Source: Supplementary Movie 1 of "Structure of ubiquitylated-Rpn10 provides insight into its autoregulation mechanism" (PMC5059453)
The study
The authors examine how ubiquitin (Ub) contacts and modifies Rpn10, which has an N-terminal vWA domain and a C-terminal ubiquitin-interacting motif (UIM). They use structures, binding assays and a genetic selection in E. coli.

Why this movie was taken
E. coli W3110 carry two halves of mouse DHFR, one fused to Ub and one to the Rpn10 construct, plus E1, Ubc4 (E2) and Rsp5 (E3). Joining Ub to the substrate should reassemble DHFR and give trimethoprim resistance. Spots of 2.5 µl were put on minimal Davis agar with 10 µg/ml trimethoprim at 26 °C and imaged with an office scanner. Grey level shows bacterial density; there is no fluorescent marker. Handwritten labels, left column: DHFR, FL Rpn10, UIM, vWA, I147A, T173,175R, Q149A (looks like Q169A), Q149R; right: DHFR (partly smudged), vWA, ΔE1,ΔE2 (incomplete apparatus), 3 mut Ub (probably L8E,I44E,V70D), H68A, I44E (Ub mutants). The DHFR spots are probably positive controls. Scan interval is given as 30 min in the methods and 1 h in the figure legend; no clock or scale bar.

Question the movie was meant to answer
Which spots grow under selection, when, and how densely, for each Rpn10 construct or Ub variant?

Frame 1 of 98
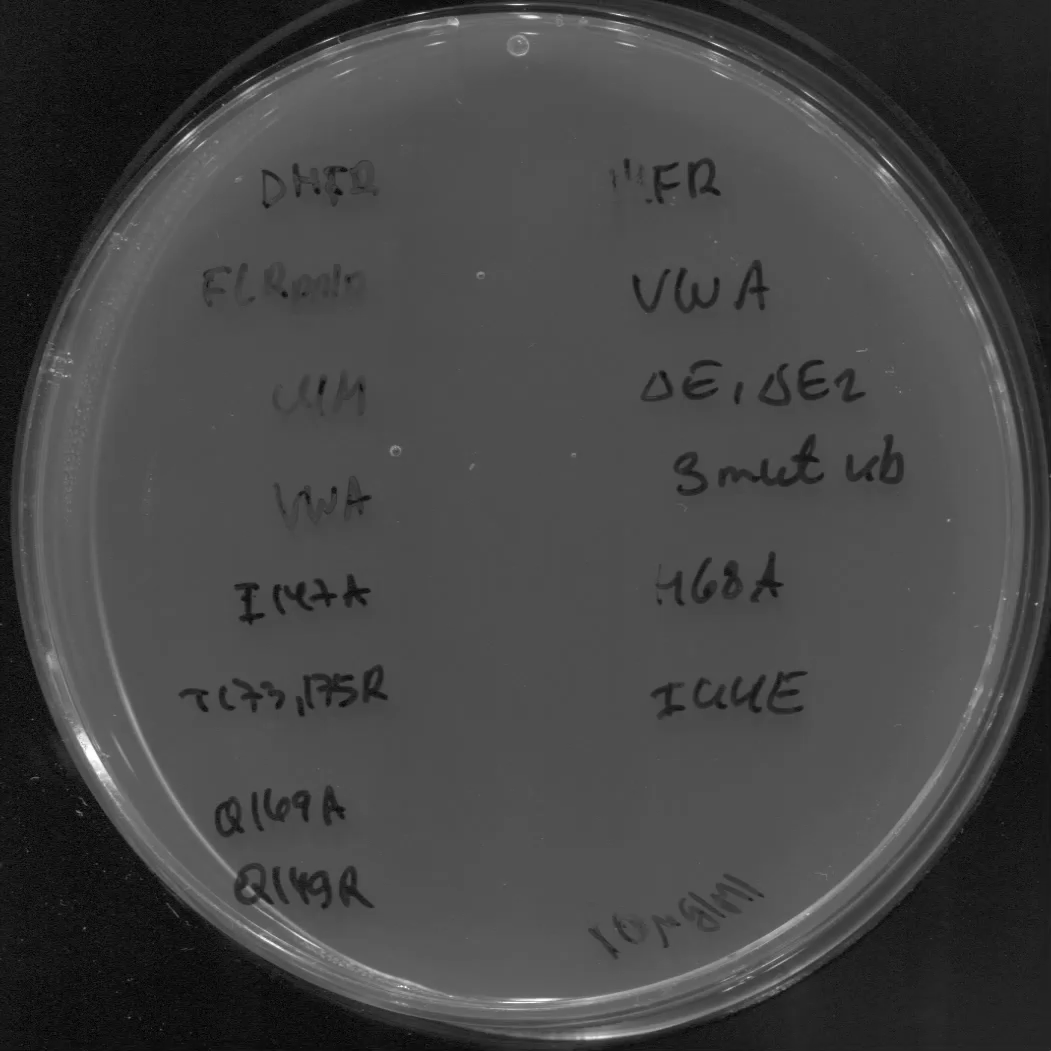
Each bacterium on this plate depends on ubiquitylation to survive. Trimethoprim blocks E. coli's own DHFR, cutting off the tetrahydrofolate needed to make thymidylate, purines and some amino acids, which minimal agar does not supply. Mouse DHFR is largely insensitive to the drug, but here it is split between Ub and Rpn10. E1 activates Ub using ATP, Ubc4 carries it, and Rsp5 helps transfer it to a lysine on Rpn10, bringing the halves together so they can fold into a working enzyme. E. coli has no native Ub system and no deubiquitylases of its own, so conjugates should persist, and growth should report how efficiently they form.

The left series asks what Rpn10's UIM and vWA contribute, and what the point mutations, probably in the vWA, cost. The right series alters Ub's hydrophobic I44 patch, while ΔE1,ΔE2 tests whether simple Ub binding, without conjugation, could reassemble enough DHFR.

At present no spot scatters enough light to stand out from the agar, even beside the DHFR labels, where the probable positive controls should lie. The inocula are therefore too sparse to detect, and this blank start cannot yet separate viable, arrested or dying cells.

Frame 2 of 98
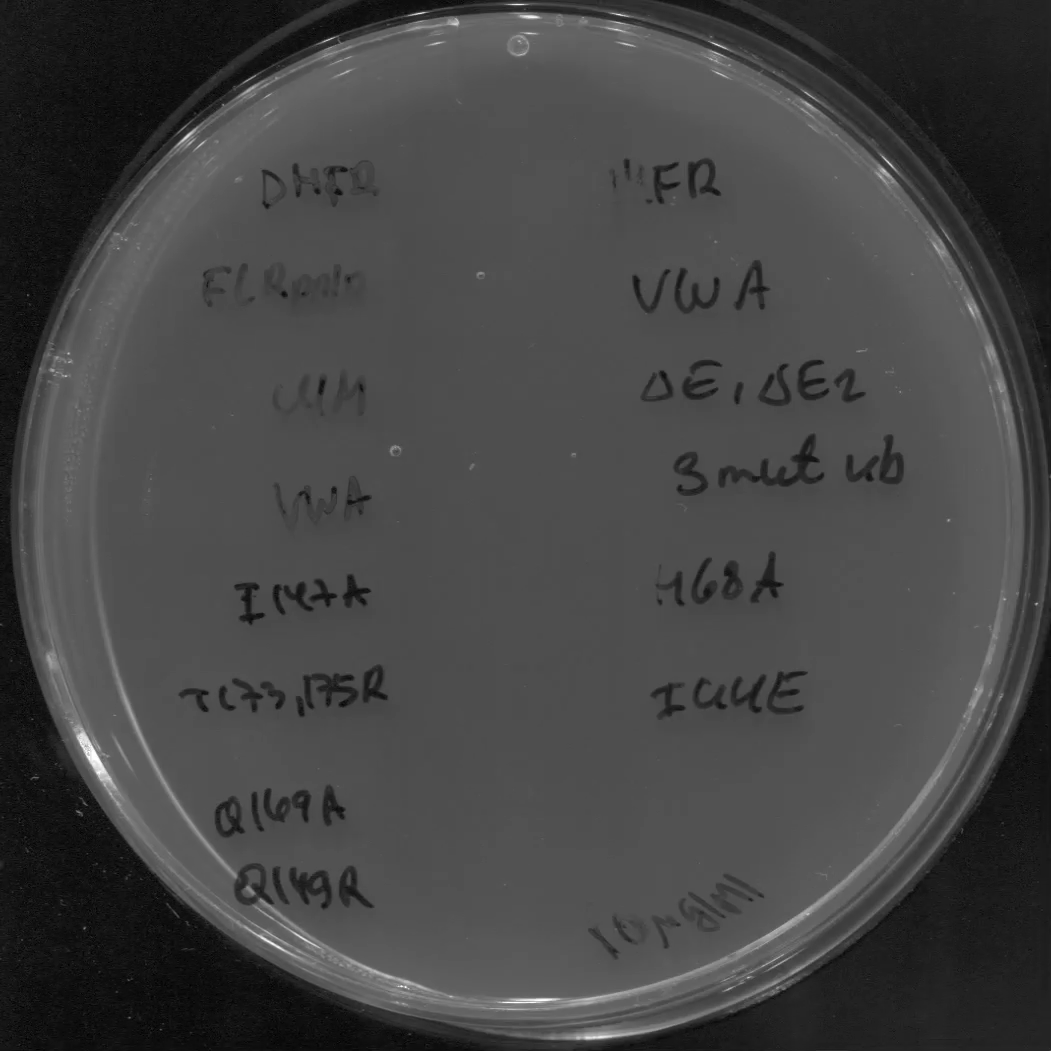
No population has become dense enough to detect over this interval, and the agar beside every label, including the two DHFR controls, looks as it did before. That is expected after only 30 min to 1 h. E. coli on minimal medium at 26 °C usually needs a few hours per doubling, and cells moved onto new agar must first adjust their biosynthetic enzymes, so even unhindered controls would have divided at most about once.

Trimethoprim probably entered the cells within minutes. Cells without enough reassembled DHFR would then be running down their remaining tetrahydrofolate and thymidylate, while those carrying Ub–Rpn10 conjugates could keep renewing them. Neither state changes light scatter yet. Because the controls are blank too, the lack of signal from the mutants and ΔE1,ΔE2 says nothing about ubiquitylation so far.

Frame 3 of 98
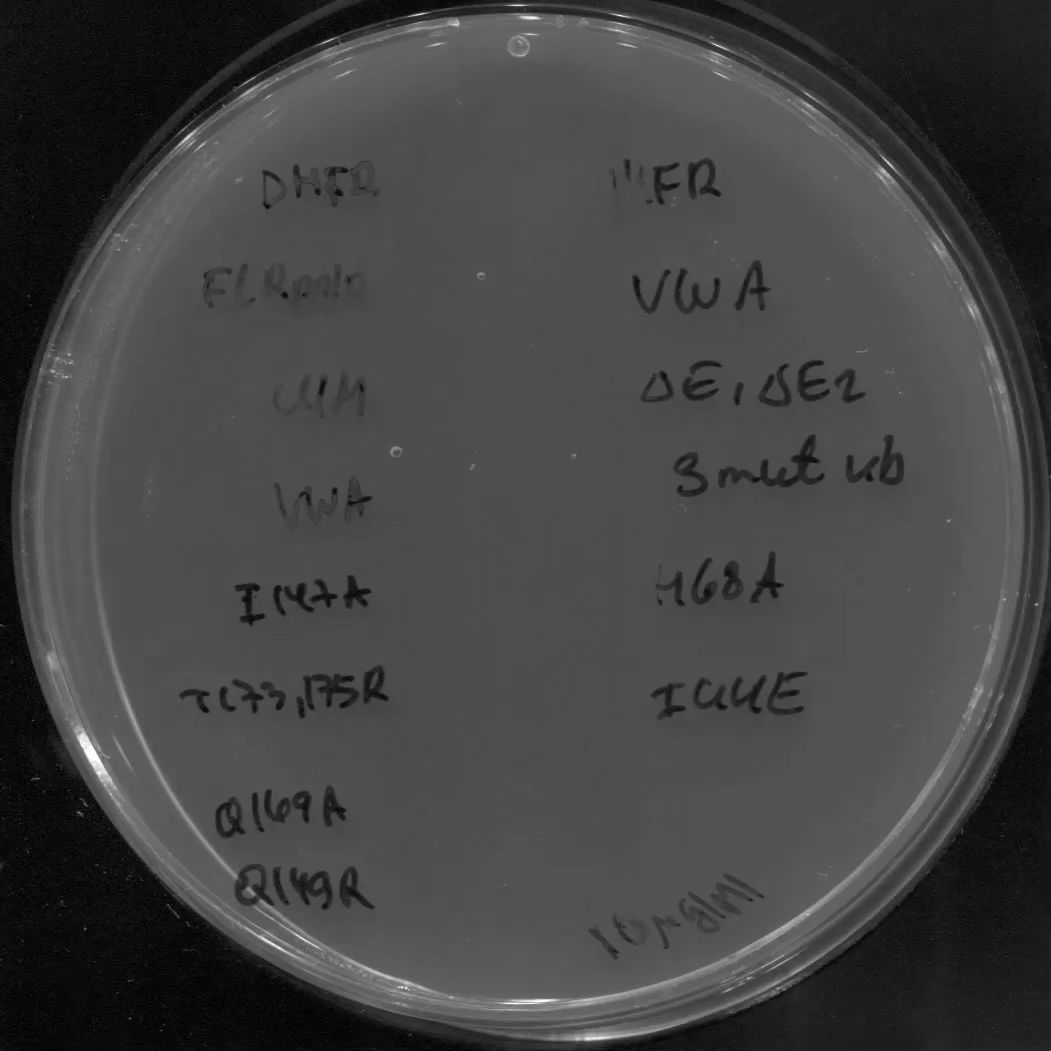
The spots remain below the density a scanner can detect. The agar beside every label, from the DHFR controls to the Q149 mutants, is unchanged 1 to 2 h after the first scan, and the close view of I147A, T173,175R and the Q149 pair shows no film of cells.

This extends the silent phase without ranking any construct. If the DHFR controls carry an already functional enzyme, they skip the ubiquitylation step and should be limited mainly by adaptation to the medium and by doubling time. Their blankness therefore points to low starting density and slow growth at 26 °C rather than to failed conjugation. In the test strains, Ub transfer to Rpn10 and DHFR refolding are probably under way where the interfaces allow it, but one or two divisions would still leave too few cells to see.

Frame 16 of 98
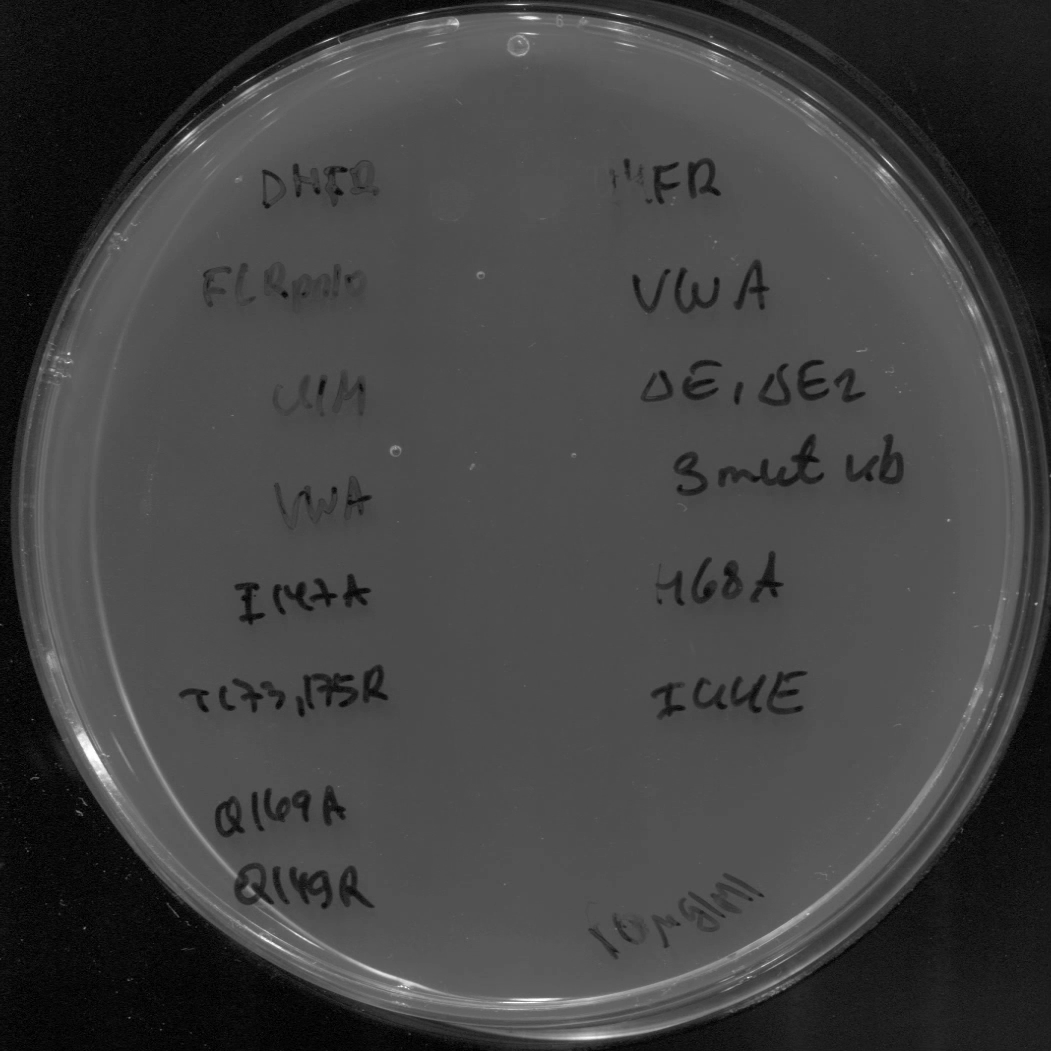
The two DHFR control populations are the first to become dense enough to scatter detectable light. A very faint disc now lies just inside each DHFR label, about 7.5 or 15 h after the first scan, depending on the interval. Both emerge only late in this stretch, the left slightly ahead, as expected if cells doubled unseen for hours before crossing the scanner's threshold. This supports their role as positive controls: cells that probably already have drug-resistant DHFR activity can keep making tetrahydrofolate, and the agar, drug dose and temperature allow growth.

No Rpn10 construct or Ub variant shows a film yet, including FL Rpn10 and wild-type vWA. The test cells must first conjugate Ub and refold DHFR from its halves, so they probably have less enzyme and either stall longer or divide more slowly. Poor viability or the burden of expressing the Ub enzymes is a weaker explanation, because on the companion plate without trimethoprim no test strain appears later than the DHFR controls. Since the unmutated constructs are still blank, the mutants' blankness cannot yet be read as lost ubiquitylation.

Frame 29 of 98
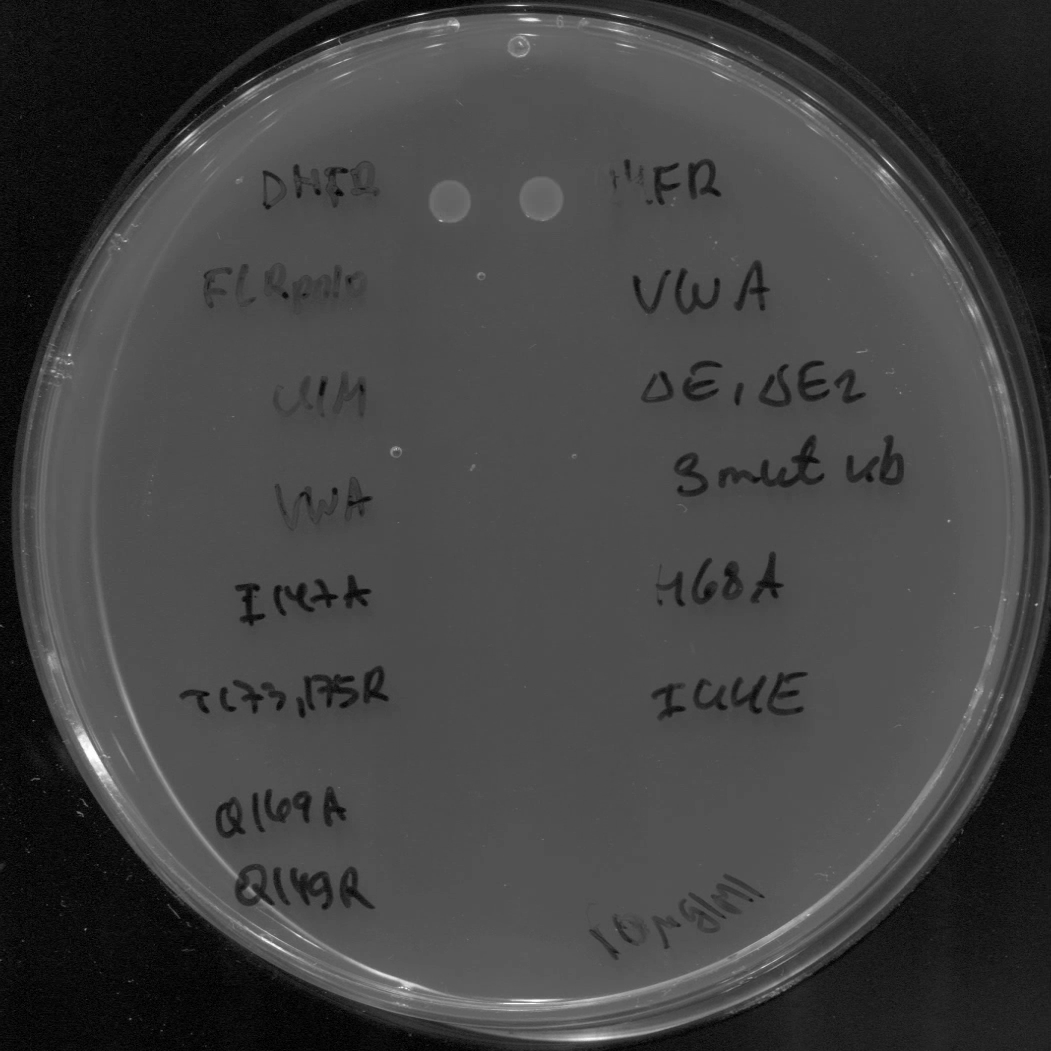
The two DHFR control populations keep multiplying under trimethoprim and have thickened from barely detectable films into dense, well-defined discs, now about 14 or 28 h after the first scan. Their density climbs steadily and nearly in parallel, so both probably have ample DHFR activity and a similar tetrahydrofolate supply. The discs gain density without noticeably widening: daughter cells fill and stack within the original drop area instead of spreading over the agar. The rims show first, probably because drying carried more cells to the drop's edge, though better nutrient access there could contribute.

Every Ub–Rpn10 strain, including FL Rpn10 and both wild-type vWA spots, remains undetectable, now trailing the controls by at least 6.5 or 13 h. If inocula were similar, conjugation-dependent DHFR is probably limiting their growth, or many cells died before enough enzyme assembled. With wild-type vWA still blank, the mutants and ΔE1,ΔE2 cannot yet be ranked.

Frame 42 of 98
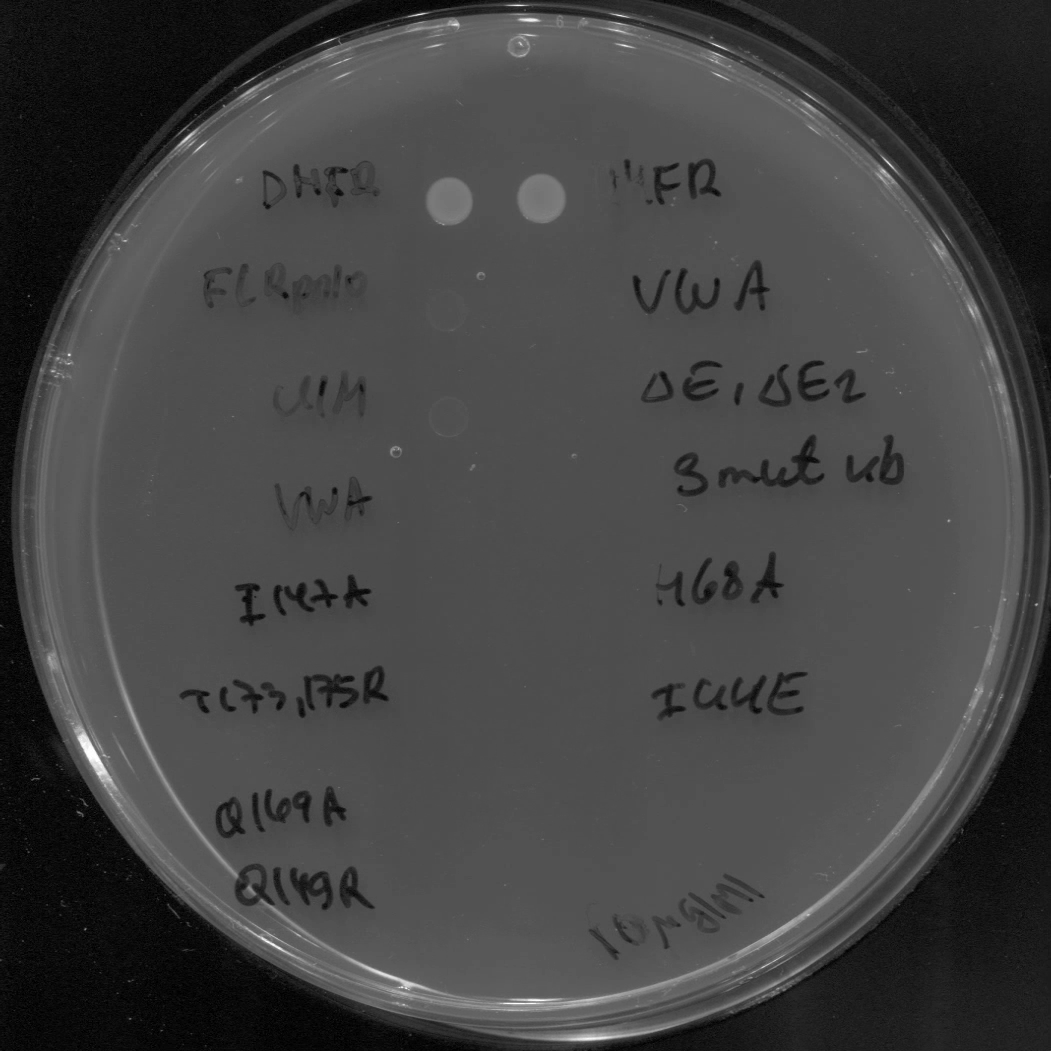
The FL Rpn10 and UIM populations are the first that depend on Ub conjugation to overcome trimethoprim. Each has become a faint film with a slightly clearer rim, its first trace emerging about 17 or 34 h after the first scan, so roughly 10 or 20 h behind the DHFR controls. UIM looks marginally denser, a difference too small to rank them firmly. Their late appearance suggests that conjugation reassembles enough mouse DHFR for growth, but that cells wait longer or divide more slowly before enough tetrahydrofolate accumulates.

Both wild-type vWA spots remain undetectable. If FL Rpn10 and UIM both carry the motif, as their labels suggest, it probably speeds modification: in other work, the UIM of the Ub receptor Eps15 binds autoubiquitylated Nedd4L, a relative of Rsp5, which promotes Eps15 monoubiquitylation (reviewed in PMC6393609). Differences in expression could also contribute. The vWA point mutants, Ub mutants and ΔE1,ΔE2 are still blank, so conjugation and simple binding cannot yet be separated. The controls keep thickening.

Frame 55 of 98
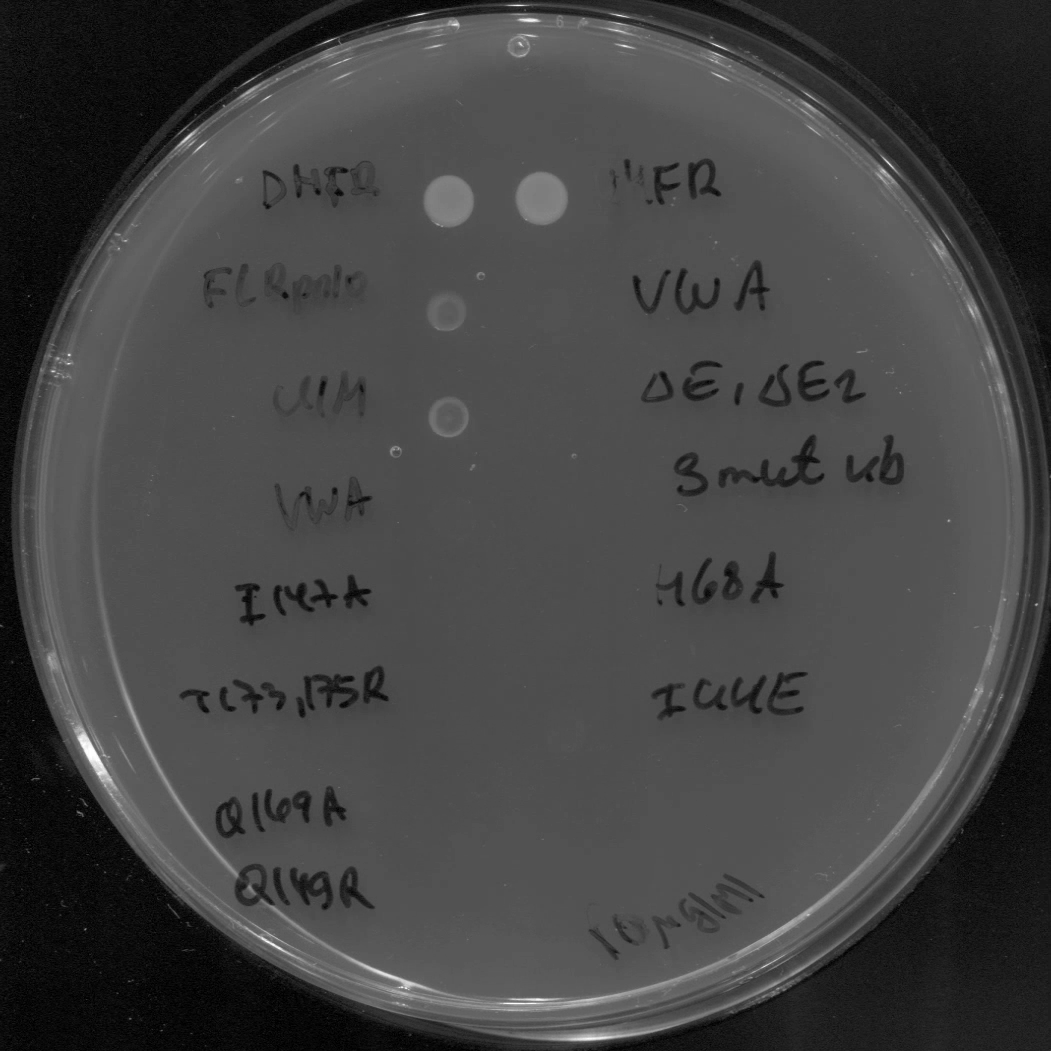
The FL Rpn10 and UIM populations now multiply fast enough under trimethoprim to turn their faint films into clear discs, about 27 or 54 h after the first scan. Their density has doubled roughly every 4 to 5 scans (2–2.5 or 4–5 h), not much slower than the DHFR controls managed at similar density, every 3.5 to 4. If scatter tracks cell number, their long delay therefore probably reflects an extended silent phase, in which enough conjugates had to build up or only some cells survived, more than slow division now. UIM now leads FL Rpn10 more convincingly, mainly in its dense rim. The UIM construct therefore seems to support conjugation without help from wild-type vWA, if its label means the isolated motif, although higher expression of a smaller fusion could give the same lead.

A very faint patch has appeared beside I44E, and fainter, doubtful ones may lie beside the two wild-type vWA labels. If they persist, Ub with a damaged I44 patch may still be attached to Rpn10, or assembled DHFR may arise another way. The vWA mutants and ΔE1,ΔE2 remain blank. The controls thicken only slightly, probably as local nutrients run low or scatter saturates.

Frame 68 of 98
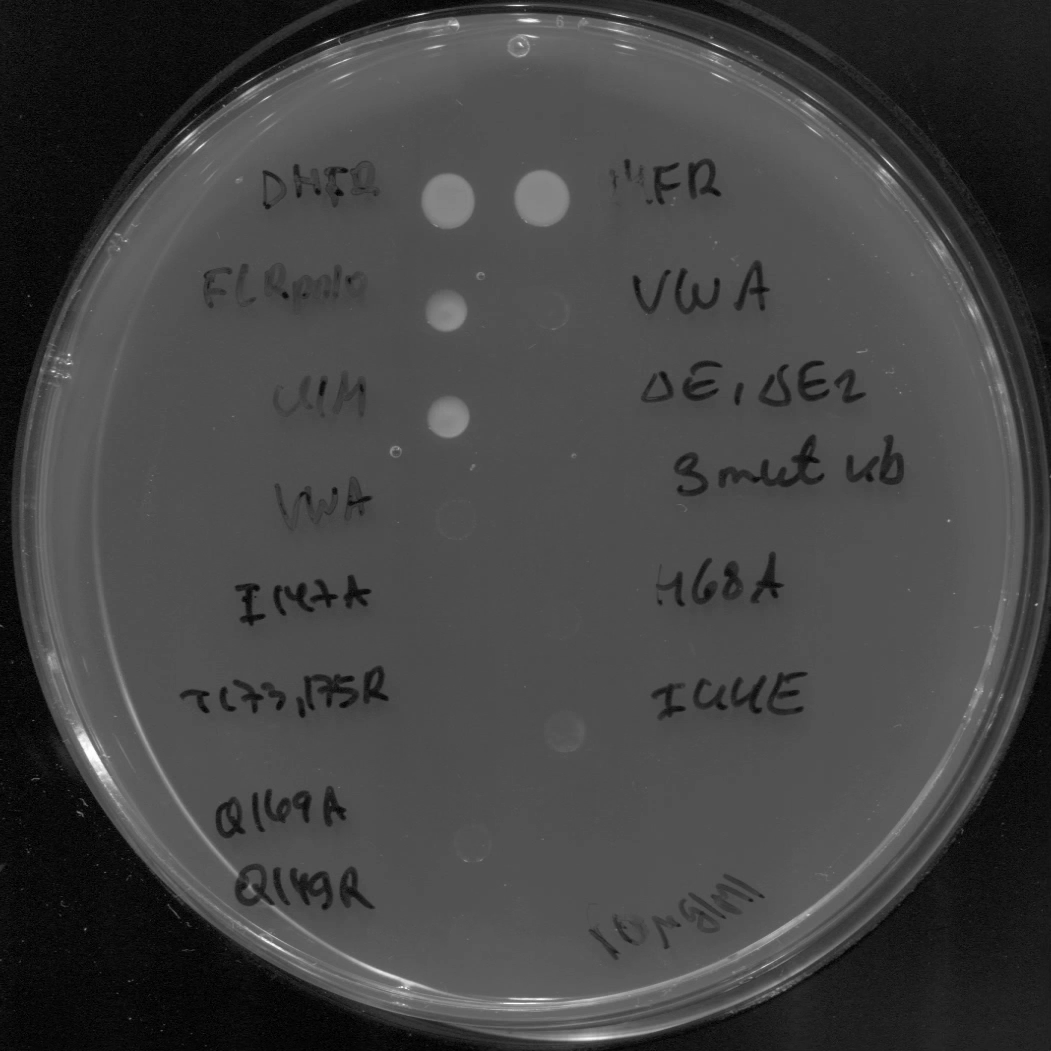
The strains with the vWA domain alone have begun to overcome trimethoprim, about 33 h or 67 h after the first scan. Both wild-type vWA populations now show faint rings, confirming the doubtful patches. They are only as dense as FL Rpn10 was 25 to 28 scans earlier, a lag of roughly 12–14 or 25–28 h, consistent with the vWA alone being modified slowly and the UIM hastening conjugation. FL Rpn10 and UIM have filled in from rim to centre and have reached control density, while the controls thicken only slowly.

The other new ring is Q149A, at about wild-type vWA density, so this substitution does not prevent growth. I147A and T173,175R remain blank, hinting that those residues help vWA modification, though they may only lag. ΔE1,ΔE2 and the triple Ub mutant are also blank, as expected if growth needs conjugation and an intact Ub surface. Yet I44E has thickened beyond wild-type vWA, which is a fair comparison only if its partner is also the vWA, and H68A is barely emerging. Damaging part of the patch therefore need not block transfer; expression or resistant cells could also explain I44E's lead.

